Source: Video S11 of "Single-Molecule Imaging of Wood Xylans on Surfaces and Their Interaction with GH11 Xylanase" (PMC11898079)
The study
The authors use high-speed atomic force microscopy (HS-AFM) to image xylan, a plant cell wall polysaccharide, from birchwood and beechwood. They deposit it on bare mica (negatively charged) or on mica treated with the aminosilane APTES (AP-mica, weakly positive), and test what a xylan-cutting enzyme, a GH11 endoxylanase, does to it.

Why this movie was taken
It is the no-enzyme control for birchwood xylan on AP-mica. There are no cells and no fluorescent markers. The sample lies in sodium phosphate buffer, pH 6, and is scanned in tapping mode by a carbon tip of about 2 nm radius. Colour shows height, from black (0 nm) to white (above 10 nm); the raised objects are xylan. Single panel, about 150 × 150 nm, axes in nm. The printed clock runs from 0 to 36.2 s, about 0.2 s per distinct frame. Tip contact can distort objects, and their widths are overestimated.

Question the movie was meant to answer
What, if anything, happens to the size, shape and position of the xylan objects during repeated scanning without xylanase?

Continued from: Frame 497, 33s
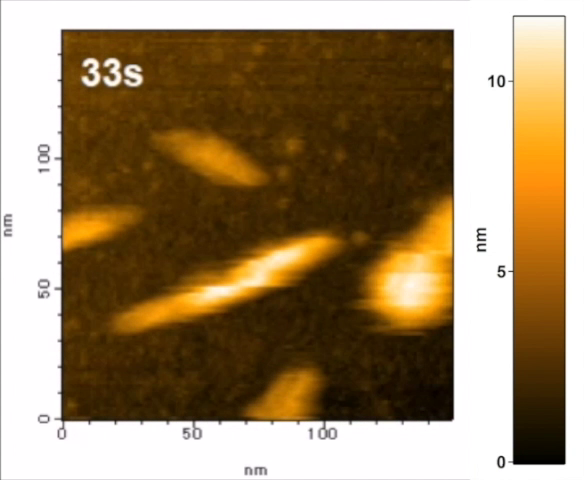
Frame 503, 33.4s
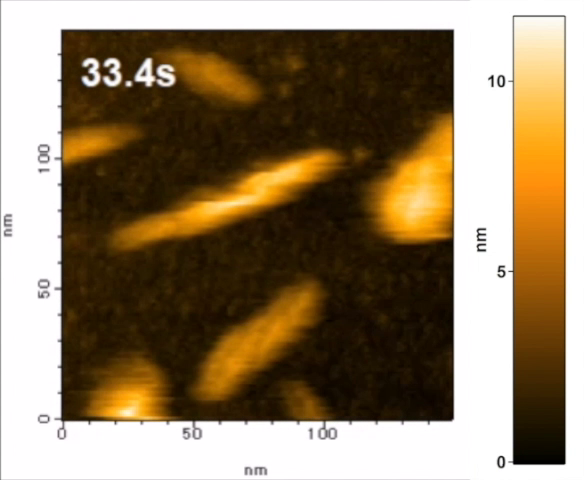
The xylan bundles stay uncut and keep their arrangement while the scan window moves about 32 nm. At 33.2 s the staggered pair looks split into pieces, but its breaks fall about 24 nm apart and the same lines cross the neighbouring rod and compact mass. The displacement grows from nearly zero at the broad rod to the full 32 nm at the thin rod, in steps of about 8 nm. The moving window probably recorded some strips of xylan twice, so the pair's extra height along that axis is not stretching or added chains. By 33.4 s it is continuous again, with its overlap intact.

The broad rod is now whole, about 65 nm long with faint lengthwise ridges. This confirms that its offset at 32 s was shear and again suggests thinner bundles packed in parallel.

The pair's crest and the compact mass dim together, but the substrate and thin rod also read lower. A baseline change explains at least part of this; reversible compression of stacked xylan remains possible.

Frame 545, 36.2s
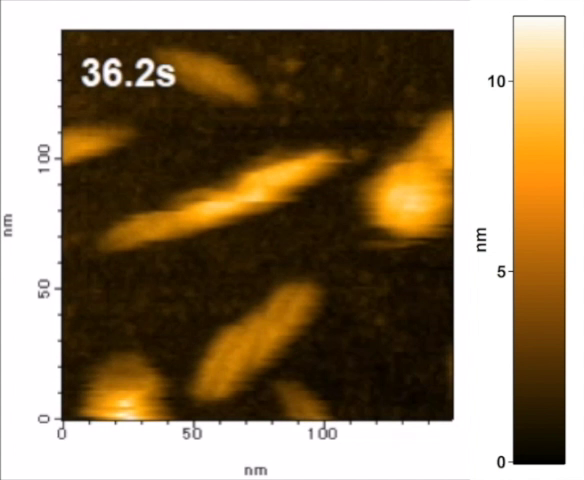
Without enzyme, the xylan bundles stay attached and uncut through the last 14 or so scans, sharing only 1 to 2 nm of drift. The staggered pair keeps its overlap, and the broad rod stays about 65 nm long with its lengthwise ridges.

The compact mass changes height mostly in step with everything else. Mass, rods and the remaining bodies all read about a tenth lower at 34.6 s, recover in the next scan and read highest at 35.4 s, so this is probably tapping force or height response. The pair's overlap partly breaks the rhythm, staying above 10 nm through the dip at 34.6 s and easing to a little above 9 nm by the end; overlapping bundles may yield or repack slightly there, or be tracked unevenly.

The mass's lower edge is the unsteady part. Fine streaks appear beside it at 34.2, 34.4, 35.6 and 36 s, it is whole at 35.4 and 35.8 s, and it looks frayed again at 36.2 s. Repeated recovery argues against material being torn away each time; a loosely held fringe or poor tip tracking is likelier, though the final fraying cannot be followed further.

In this last stretch the tip neither cuts nor disperses the xylan. Slow wear remains untested because these bodies were viewed for only about six seconds.

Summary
Birchwood xylan chains pack into bundles, probably through hydrogen bonding and hydrophobic contact. Their charged uronic acids should help hold them to the weakly positive AP-mica. From 0 to 9.6 s, rods about 90 and 50 nm long and 5 nm tall kept their outlines, sharing only a slow drift of several nanometres. Between 9.8 and 20 s the scan window moved in steps across new surface, revealing end-to-end rods, a bent body, a junction and a thick spindle. Bodies that looked cut became whole in later scans, so the breaks came from window motion. Two piled bodies did change locally: the bent body's blunt end narrowed (13 to 14.2 s), and a high patch on the spindle dropped at 19.4 s and had not recovered by 23.2 s. After further moves, a larger assembly and a junction appeared (23.6 to 28.2 s). From 29.8 to 36.2 s a staggered pair kept its overlap and a broad rod its 65 nm length, while a compact mass had an unsteady lower edge without clear loss. Throughout, measured heights often rose and fell together across all bodies, isolated rods included.

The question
Without xylanase, the xylan objects show no independent movement, cutting or dispersal. Position changes are shared drift or stepwise window moves. Lengths and outlines persist within each stable period, best seen at 0 to 9.6 s, 20 to 23.2 s and 30.2 to 36.2 s. Height is less constant: all bodies swing together by about 5 to 20%, sharply at 10 to 11.2 s and 23.8 to 24.4 s, probably through tapping force or height response. Shape is not perfectly fixed either, since the tip probably pressed down or displaced loosely stacked xylan in the spindle and the blunt end. The movie answers the question well for isolated rods over several seconds, and only partly overall. No complete body was followed for longer than about ten seconds, and slow wear remains untested. A fall in height alone should therefore not be read as digestion when enzyme is present; loss of length or of whole bundles would be better evidence.

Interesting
1. Tapered rods, mostly 45 to 100 nm long and about 3 to 6 nm tall, recur across the surface. Lengthwise ridges on the broad rod (30.6, 36.2 s) suggest thinner bundles packed in parallel. I am fairly sure of the shape, less of the packing. Neutron scattering shows that beechwood glucuronoxylan already aggregates in water (PMC12993250), so bundles may form before adsorption. Size-fractionated xylan, scattering from this suspension and sharper tips could test that, and whether chain length sets bundle size.

2. Shared height swings suggest soft bundles flattened by a varying tap. In other work, DNA lying on mica read 1.1 to 1.5 nm depending on tapping settings, against an estimated true 1.9 nm (PMC6523151). A changing instrument response could look the same. Scanning one rod at several set forces, beside a hard particle of similar height, would separate them.

3. Overlaps and piles are the weak points: the junction's and the pair's crests vary about 6% beyond the shared swing, against about 2% for isolated rods, and the lasting change at 19.4 s was in a piled patch. Upper bundles may touch fewer amines. Confidence is moderate, since uneven tracking is also worst there. Force mapping could test it, and GH11 could show whether raised bundles are cut sooner.

4. The compact mass (30.6, 36.2 s) may not be a second packing form, because it runs into an arm that leaves the field. Added up, the window moves bring the last view back beside the first, so that arm may be the tall corner body seen at 0 s. This is a guess; a wider final scan would settle it.

